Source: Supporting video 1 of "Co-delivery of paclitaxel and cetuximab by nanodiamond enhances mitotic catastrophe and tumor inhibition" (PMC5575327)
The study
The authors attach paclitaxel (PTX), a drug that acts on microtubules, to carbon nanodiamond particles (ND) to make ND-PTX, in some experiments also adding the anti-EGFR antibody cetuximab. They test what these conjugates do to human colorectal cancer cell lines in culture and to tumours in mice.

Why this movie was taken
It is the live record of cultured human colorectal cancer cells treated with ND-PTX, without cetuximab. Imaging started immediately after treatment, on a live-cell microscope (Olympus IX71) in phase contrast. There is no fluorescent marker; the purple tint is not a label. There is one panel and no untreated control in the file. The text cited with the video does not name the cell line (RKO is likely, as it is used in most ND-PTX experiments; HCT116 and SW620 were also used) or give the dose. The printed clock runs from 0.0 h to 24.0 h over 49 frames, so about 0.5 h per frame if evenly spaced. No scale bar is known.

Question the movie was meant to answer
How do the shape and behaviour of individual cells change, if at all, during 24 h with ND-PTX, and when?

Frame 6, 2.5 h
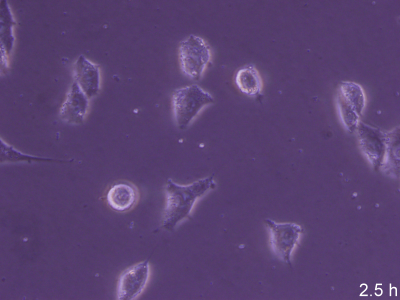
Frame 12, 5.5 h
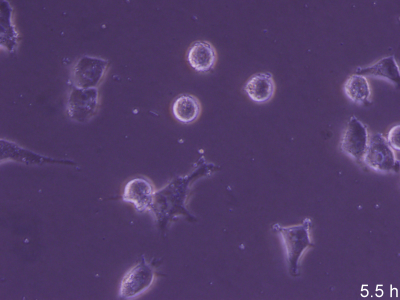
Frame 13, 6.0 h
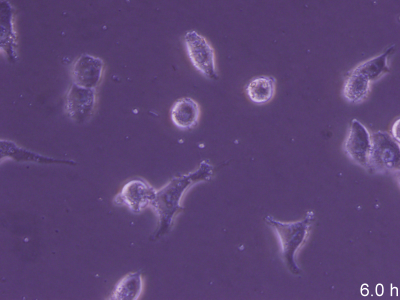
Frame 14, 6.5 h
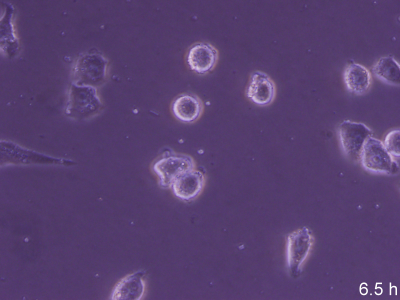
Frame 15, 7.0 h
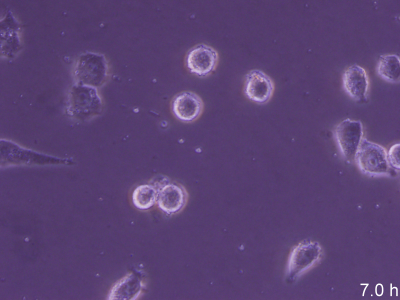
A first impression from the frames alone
The first cell to round has a short clean sphere phase, then hours of whole-body shunting between lobes. Seen: it is a clean sphere at 2.5-4.0 h and pointed and uneven by 4.5-5.0 h. From 6.5 to about 10.5 h its body repeatedly changes sides, with granular lobes opposite, before dense blebbing from 12.5 h and a small round core by 16 h. Cells that round at 5.5-8.5 h mostly stay smooth for many hours. Established: cortical oscillation occurs when contractility is not spatially confined, for example in failed cytokinesis or with disturbed microtubule control of RhoA. Inference: a cell reaching mitosis soon after treatment, before enough drug had been taken up to hold it, may exit into a failed, oscillating cleavage. This would be a dose-by-arrival-time effect.

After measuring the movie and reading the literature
Dying drug-treated cell sloshes between lobes for hours
One cancer cell treated with a paclitaxel-nanodiamond drug stays a smooth ball for only about two hours, then bulges from side to side for hours before breaking up; one later-rounding cell does the same briefly just before it dies, so when a cell rounds is not shown to be the cause.

What cannot be tested comes first: this movie has no DNA, cyclin, myosin or drug-uptake label, no untreated control and one image per half hour. Mitotic state, failed cytokinesis, oscillation and a dose effect are all untested.

What is seen is one RKO cell of seven followed. It rounds into a clean sphere for about 2 h (frames 6-9), turns angular and lobed, and by 6.5 h is a smooth body with a granular lobe. Measured lobe bearings go from right/upper right (frames 14-15) to lower left (16-21) and back (23-24): two reversals in 5 h, with frames 17 and 22 two-sided. By 12-12.5 h blebs cover it and by 16 h a small core remains. That part of the observation stands.

Three corrections follow. First, frames 2-13 are stored as swapped neighbours. A path built on image similarity alone returns 1,3,2,5,4 ... 13,12,14 onward; six of six swaps persist with this cell masked out, and planted swaps are recovered, although small single regions are noisier. The printed clock hides this. The paper's '4 h' panel matches the frame printed 5.0 h, a mismatch the swap only half explains. The later reversals lie in frames whose order is sound. Second, it is not clearly the first to round: the right-centre cell is near-round earlier and stays round from frames 8/9. Third, one cell that rounded at 7.5-8 h, smooth in six control frames, forms a similar lobe at frame 42, reverses it at 43-44 and fragments at 45.

That weakens the arrival-time idea, without refuting it: of two early rounders one lobes for hours and one stays essentially round to 22.5 h; of the later rounders one lobes briefly. Rounding to fragmentation took 10 h here, second shortest of seven (about 8-18.5 h by eye); RKO-derived lines in taxol take about 13-14 h to die.

The best reading, at about 0.5, is a prolonged contractile and blebbing phase before paclitaxel-induced death, during mitosis or after slippage. Against it, the phase is several times longer than in the one similar cell, and five of seven cells show no reversal. Neighbour contact coincides with the first deformation and may contribute.

The paper says only that round-up and apoptotic cells are seen; Fig. S3 shows this cell lobed without comment, and Figs 1-4 hold no single-cell record. Contractile disorder at mitotic exit is published. What is left is one cell with an unusually long pre-death phase, and a warning that early frame times are unreliable by about half an hour or more.

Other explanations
1. Early mitotic exit with failed, oscillating cleavage because little drug had entered (first reader), about 0.12. For: short sphere phase; two-lobed outlines in 17, 18, 20, 22. Against: no furrow or daughter pair resolved; a cell rounding at 7.5-8 h lobes too; the right-centre cell, round within about 1.5 h of it, stayed essentially round to 22.5 h. So of 2 early rounders, 1 shows it; the comparison needs many more.
2. Slippage then blebbing without a cleavage attempt, about 0.25. For: sphere lost after 2 h, long lobed phase; the bottom cell re-spreads after 16 h. Against: it never spreads flat; RKO rarely slips in taxol; no nucleus visible.
3. Mechanical disturbance by the neighbour, about 0.1 as main cause. For: deformation starts as the spread neighbour nears and touches it (10, 12, 13), and they stay attached. Against: the lower-right cell lobes without visible contact. n = 1 each way.
4. Frame-order artefact: real for frames 2-13 and it creates some apparent early back-and-forth; it does not explain the reversals in 14-24, where no swap improves order in the whole frame.
5. True periodic cortical oscillation: untestable. Published periods are of minute scale (established knowledge, no paper opened), so 30 min sampling aliases them.

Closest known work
Nearest, opened: PMC4868679 (passages). RKO-derived cells in taxol typically die in mitosis and rarely slip, about 13-14 h to death. Same cell line and drug class, similar timing. Left over as new: only the several-hour side-switching phase in one cell, not described in the passages read.
PMC4444126 (passages opened): tumour treating fields cause blebbing at metaphase exit, aberrant exit and furrow regression in HeLa; it cites violent blebbing and spindle rocking after anillin, ECT2 or septin loss. Similar contractile disorder, different cause, with chromosome labels.
PMC3006339 (one passage opened): wide cell-to-cell spread of arrest duration in phase-contrast movies.
Not opened: PMC7339229 (abstract), blebbing in endothelial cells via GEF-H1/Rho/ROCK with microtubule depolymerisers. Searches did not surface the classic cortical-oscillation papers, so absence in print is not claimed.

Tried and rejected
Automatic tracking of the focal cell's area and solidity failed once it touched its neighbour. First lobe-bearing measure clipped the cell and gave false lobes in controls; replaced by a check, where the lower-right controls are clean but the centre-cell crop is cut off and not used. A swap of the last frames (46/47, 48/49) is not claimed: path ends are poorly constrained and runs disagree. Single-region swap tests are noisy and were not used alone. An oscillation period is not recoverable at 30 min sampling. Repeat in another movie: none exists.

